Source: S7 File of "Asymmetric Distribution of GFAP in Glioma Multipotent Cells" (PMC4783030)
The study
The authors use mGb4, a clonal multipotent cell line grown from a human glioblastoma. They follow GFAP, the main intermediate filament protein of astrocytes, through mitosis, using antibody staining of fixed cells and time-lapse imaging of living cells.

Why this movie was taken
It is one of several live recordings of mGb4 cells transfected with GFAP fused to EGFP (green), made to check the staining with an independent method. H2B-mCherry (red) was co-transfected to show the nuclei and chromosomes. The exact construct is not given in the caption; it is probably human GFAP alpha (hGFAPα-EGFP-N3), as in the related figure. Cells were on poly-D-lysine/laminin-coated glass at 37°C and 5% CO2. Single panel, both colours merged; each frame is a confocal stack (0.5–1 µm steps) merged into one plane. The printed clock runs from 0 to about 24 min 47 s, with about 7 distinct frames. Scale bar 10 µm.

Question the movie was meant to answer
Where is GFAP-EGFP in the cell during mitosis, and how is it shared between the two daughter cells?

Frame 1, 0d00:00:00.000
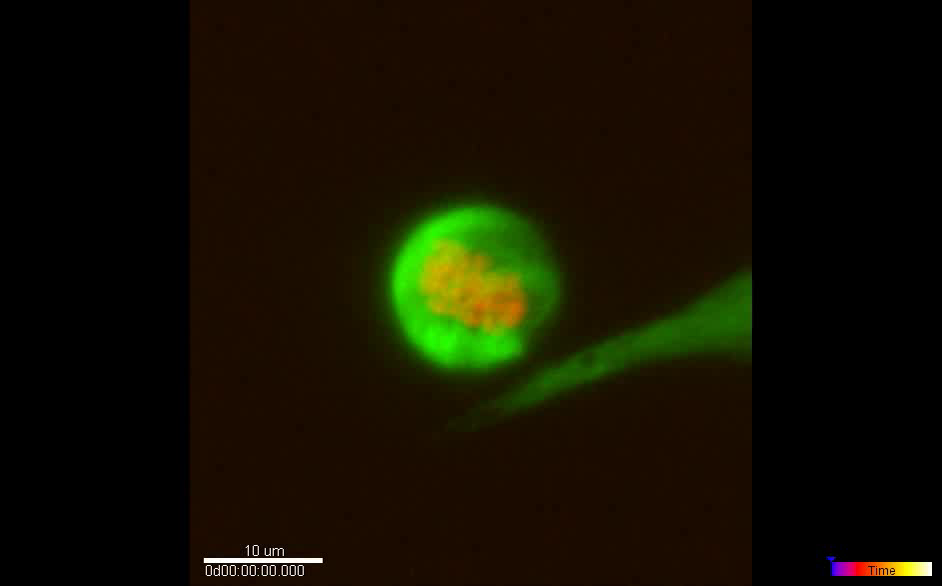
The dividing glioblastoma cell is in prometaphase or early metaphase, and its GFAP is already unevenly placed before the chromosomes separate. GFAP is a type III intermediate filament protein that, with partners such as vimentin, forms a flexible network supporting astrocyte-like cells and their processes. Work in other cells shows that mitotic kinases, including Cdk1, Aurora B and Rho-kinase, phosphorylate type III filament proteins such as GFAP and favour their disassembly (PMC3861614), so that the network can be split. The experiment asks where GFAP-EGFP lies during division and whether both daughters receive similar shares.

The cell has rounded up to about 14 µm across, while its neighbour keeps a long, tapering GFAP-containing process typical of a spread cell. H2B-mCherry marks condensed chromosomes gathered in one broad, lumpy band, with no separated sets; the band could be a plate still forming or one seen obliquely. GFAP-EGFP fills a thick crescent along one side of the cell, and the opposite side is much dimmer. A peripheral position fits mitotic U-251 astrocytoma cells, where GFAP filaments also move outward (PMC6744490). Faint streaks elsewhere in the cell suggest that some bundles survive, but the crescent itself could still mix filaments with a soluble pool. Because the stack is merged, GFAP apparently over the chromosomes may lie above or below them. If the spindle axis crosses the band, the half beside the neighbour's process holds about a fifth more GFAP signal than the other, a mild bias.

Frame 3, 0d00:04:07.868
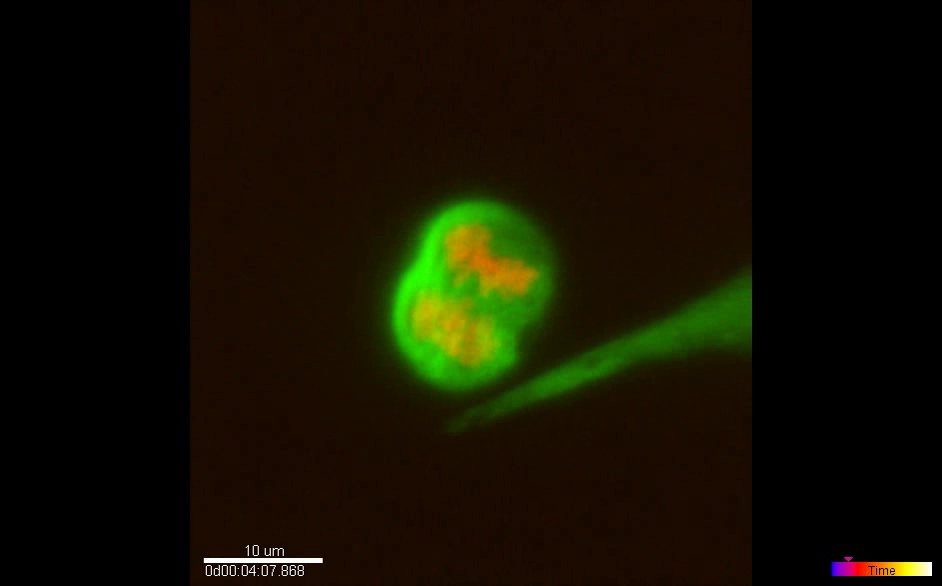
The cell has entered anaphase and is starting to cleave. Its H2B-mCherry-marked chromosomes have split into two roughly parallel sets about 6 µm apart, and a few arms of one set trail toward the midzone. This took under about four minutes, so the earlier band was probably a metaphase plate close to anaphase. Cohesin cleavage by separase would have freed the sister chromatids for the spindle to pull apart. The cell has lengthened to about 16-17 µm, and both flanks are indented between the sets, probably as RhoA-driven actomyosin begins to contract.

The spindle axis does cross the old band, so GFAP-EGFP is biased toward the daughter near the neighbour's process. The bias is small: that half of the cell holds about 15% more GFAP signal. The strongest GFAP now runs along one flank, continuous across the early furrow into both halves, while the bright pool at that daughter's pole, beside the process, has dimmed. The cell's total GFAP signal is almost unchanged, so GFAP has been rearranged rather than lost; it may have moved with the reshaping cortex, or the cell may have tilted. Furrow kinases have not visibly cleared it yet.

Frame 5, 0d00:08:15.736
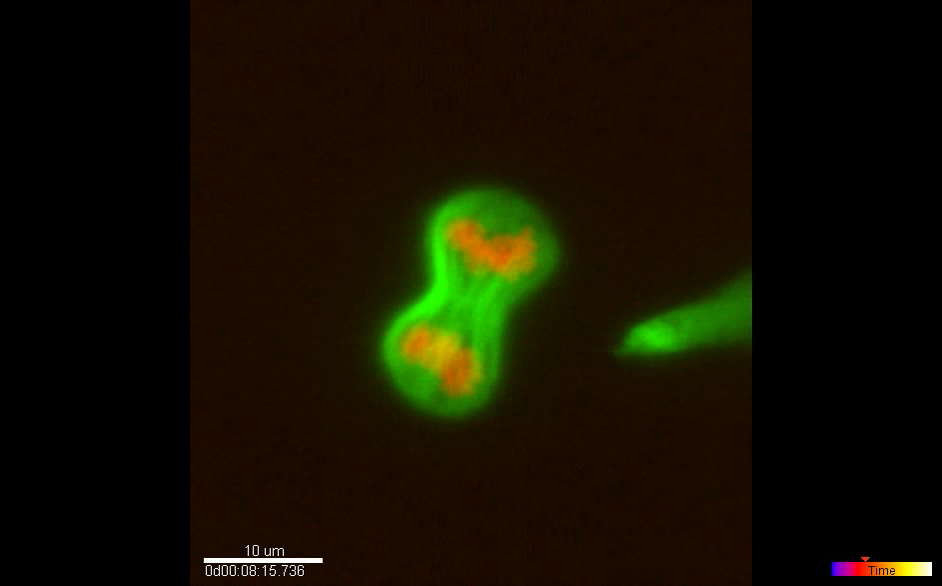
The cell has moved into late anaphase with cytokinesis well under way. Its still-condensed H2B-mCherry-marked chromosome sets are now about 10 µm apart, and the cell has stretched to about 20 µm, consistent with anaphase B spindle elongation. The furrow has narrowed the waist to about 6 µm, probably through actomyosin contraction.

GFAP-EGFP now follows the division axis. The strong flank band bends through the furrow into both daughters, and fainter lengthwise streaks cross the midzone and the opposite flank. These streaks suggest bundled filaments, so the signal is not all soluble. Both poles are comparatively dim, which weakens the earlier bias toward one daughter. The ingressing cortex may be gathering and aligning bundles; midzone microtubules could also guide them. Kinase-driven disassembly may be occurring, but it has not emptied the furrow.

The neighbour has retracted its process by roughly 16 µm, bunching its GFAP into a bright blunt tip.

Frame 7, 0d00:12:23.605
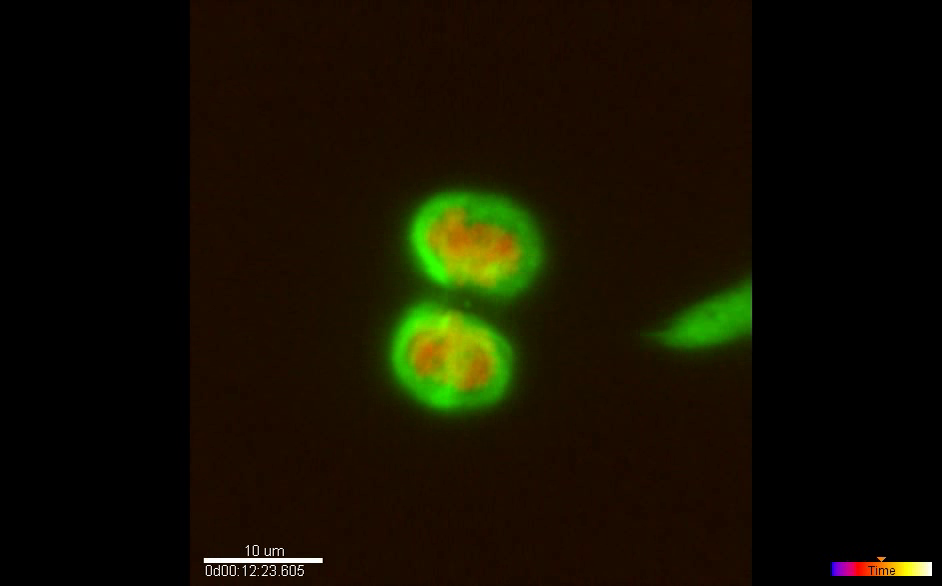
The furrow has closed to the point where the cell is now two rounded daughters, each about 10 µm across, and both have inherited GFAP. The flank band that ran through the waist has been divided: in the daughter farther from the neighbour's process, its thick crescent ends abruptly at the cleavage face, while the other carries GFAP around its rim and in a bright strand crossing its chromatin, between two H2B-rich lobes. In both daughters GFAP is denser on the side facing the cleavage gap than toward the pole, as expected if the furrow's bundles were cut and each half stayed with its cell. The two GFAP signals are equal within a few per cent, so the mild early bias did not become one-sided inheritance.

GFAP is nearly absent from the narrow gap, apart from a faint dot, perhaps a remnant in a thin intercellular bridge. Clearance fits furrow phosphorylation by Aurora B and Rho-kinase, but the severing fell between frames, so constriction could also have displaced or broken the bundles. Abscission cannot be judged.

The H2B-mCherry-marked chromatin covers about 40% more area, suggesting telophase decondensation. The sets have come back from 10 to 9 µm apart, so spindle elongation has probably finished. The neighbour's process has withdrawn about 3 µm more.

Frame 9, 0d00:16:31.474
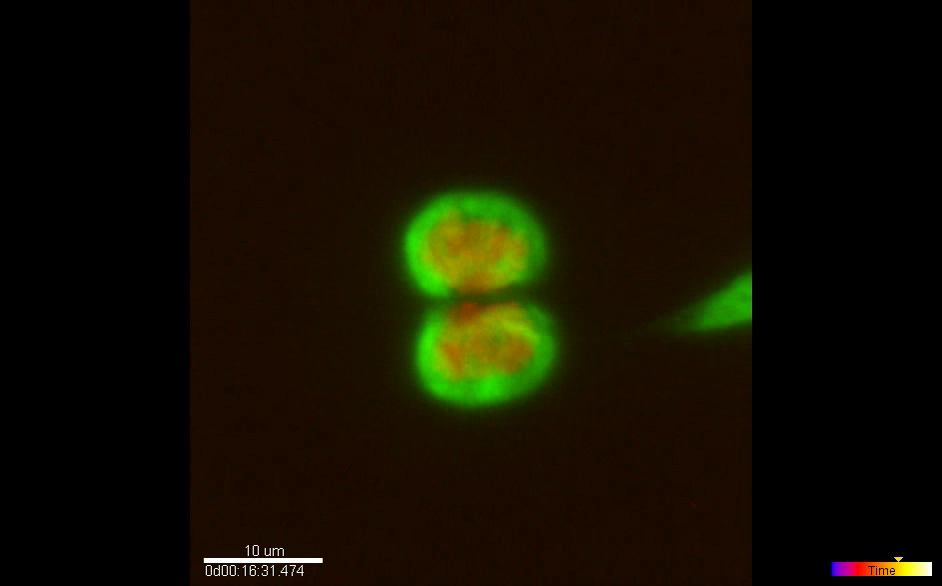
The daughters are relaxing against each other and rebuilding interphase-like nuclei, while each keeps its share of GFAP. Each has widened to about 12 µm and flattened along the shared face. The daughter nearer the neighbour's process has swung about 3 µm sideways, and the chromatin masses have drawn roughly 1.5 µm closer, probably as cortical tension falls and the cells spread or re-adhere. H2B-mCherry covers about 30% more area with its total signal roughly steady, consistent with continuing decondensation; nuclear envelope reassembly is likely but unlabelled.

GFAP-EGFP now forms an outer crescent in both daughters and has become weak along much of the cleavage face, where H2B-rich patches lie opposite each other. This is a reversal, because GFAP was dense just inside that face four minutes earlier. The weak zone is therefore not simply left over from furrow clearance; the enlarging chromatin may have displaced the network, or late disassembly, rotation or cell movement may have removed it from the face. The strand over the nearer daughter's chromatin persists as a curved streak, suggesting a surviving bundle. No H2B bridge or GFAP dot spans the gap, but abscission remains unproven. The two GFAP signals are still equal. The body of the neighbour's process keeps withdrawing, leaving a faint thread ahead of it.

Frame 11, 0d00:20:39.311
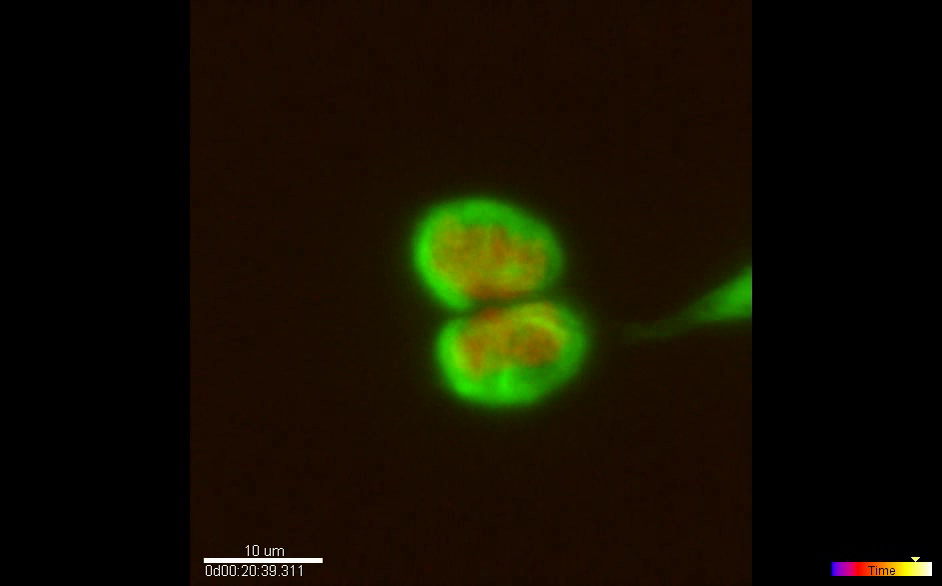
The daughters are settling into early G1-like shapes, and each keeps an equal share of the GFAP. They press closer and have lengthened slightly along their shared face, to about 13 µm. Both have shifted toward the neighbour, the nearer daughter by about 2 µm and its sister by about 1 µm, probably through uneven re-adhesion. The chromatin masses have closed only another 0.5 µm, to about 7 µm apart, so their approach has slowed.

GFAP-EGFP still forms outer crescents and remains weak along the cleavage face. In the nearer daughter, the streak over the chromatin is now an arc around a rounded H2B lobe, while a GFAP focus sits at a notch on the nucleus's outer side. This suggests filaments reassembling or gathering around the nucleus as mitotic phosphorylation is reversed, although rotation could also have exposed them. H2B-mCherry is smoother and dimmer, consistent with decondensation, though bleaching could contribute.

The neighbour's faint thread now carries about three times more GFAP signal, but its end has barely advanced. It lies about 2.5 µm from the nearer daughter, roughly half the earlier distance, mainly because the daughter moved toward it. There is no visible contact.

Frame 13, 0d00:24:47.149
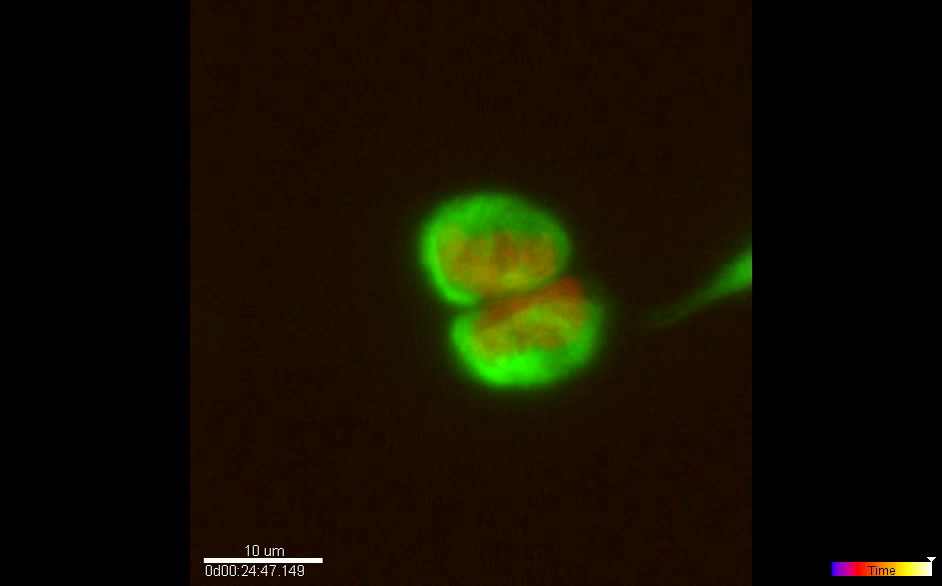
The daughters are packing together again in early G1-like shapes, with each nucleus against the cleavage face and GFAP mostly on the far side. The nearer daughter moves about 2 µm toward its sister and the neighbour, and the chromatin masses close from roughly 7 to just under 6 µm apart, so their approach has sped up again. Uneven re-adhesion or pull through a residual bridge could drive this.

In the nearer daughter, a wedge of H2B-rich chromatin now lies along the shared face with little GFAP over it, only about 60% of the signal over the opposite side of the nucleus, while GFAP-EGFP pools at the opposite pole. The daughters' total signals are still equal within about 5%, so the pool reflects GFAP gathering there, not a larger inheritance. This suggests a network that is excluded locally rather than a freely diffusing pool, although tilt or movement between colour scans could exaggerate the wedge. The arc over the chromatin persists, but the notch focus has merged into the polar pool, weakening the case for a perinuclear cage.

The sister keeps its outer crescent. Both daughters finish with similar amounts of GFAP, differently arranged; abscission remains unproven. The neighbour's thin extension has withdrawn about 2 µm without visible contact.

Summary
GFAP filaments support astrocyte-like cells and must be divided when the cell splits. In other cells, mitotic kinases promote disassembly of such filaments (PMC3861614).

At 0:00 this rounded cell held its chromosomes in one band, probably a metaphase plate, with GFAP-EGFP in a crescent along one side. By 4:08 the H2B-mCherry-marked sets had separated and the furrow had begun. At 8:16 the sets were about 10 µm apart, and GFAP ran through the narrowed waist as a strong flank band and fainter streaks, so the furrow had not cleared it. By 12:24 two rounded daughters each held GFAP, densest toward the cleavage side, with almost none in the gap. Kinase-driven disassembly, constriction or both could have divided the band; the frames missed that step. From 16:31 to 24:47 the daughters pressed together, their chromatin became more diffuse, and GFAP became weak along the shared face and gathered on the outer sides. This suggests entry towards G1, but neither nuclear envelope reassembly nor abscission can be judged.

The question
For this cell the movie gives a clear answer: GFAP-EGFP is unevenly placed within the mother but shared equally. It is a one-sided crescent before chromosome separation (0:00), a flank-biased band with lengthwise streaks crossing the furrow (4:08, 8:16), then crescents or rims in both daughters. The half nearer the neighbour held about 15-20% more signal at 0:00 and 15% more at 4:08; the halves were equal at 8:16, and the daughters differed by no more than about 6% from 12:24 to 24:47. Total signal stayed within about 6%, so GFAP was rearranged rather than lost. The bright polar pool at 24:47 is a local gathering, not a larger share. The same kind of measurement gives roughly three- to fourfold differences in two of the study's asymmetric GFAP-EGFP movies and only 1-4% in its EGFP control. Limits remain: intensities come from a merged, compressed stack with some bright pixels clipped, and this is one cell expressing introduced GFAP.

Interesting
1. GFAP is biased to one flank, running along the division axis at 8:16, and the farther daughter keeps that flank's crescent. A bias parallel to the axis could let an uneven network be shared equally, whereas a bias across the plate could give one-sided inheritance, as two sibling movies show. The pattern is clear; its cause is not. Test by measuring three-dimensional GFAP and its angle to the spindle in many divisions, with labelled microtubules and actin, and with Aurora B or Rho-kinase inhibited after anaphase onset.

2. GFAP over the chromatin is about 1.3-1.4 times denser on the cleavage side than the pole side at 12:24, but falls to 0.8 and 0.6 times in the two daughters by 24:47, leaving a GFAP-poor chromatin wedge in the nearer one. The network moves away from the new face after cleavage, so the weak zone is not simply left over from the furrow. The expanding nucleus may displace it, or late disassembly may remove it. The reversal is seen in both daughters; the wedge itself is less certain, given possible tilt or movement between colour scans. Test with faster unmerged stacks, a nuclear envelope marker and photobleaching of GFAP.

3. The neighbour's process retracts by roughly 16 µm between 4:08 and 8:16, bunching GFAP at its tip. A faint thread remains ahead of it at 16:31 and carries about three times more GFAP signal at 20:39, although its end barely advances. GFAP may be compacted during retraction and then refill the thread. The retraction is clear, but any response to the division is speculative. Test by comparing processes beside dividing and non-dividing cells, with and without myosin inhibition.

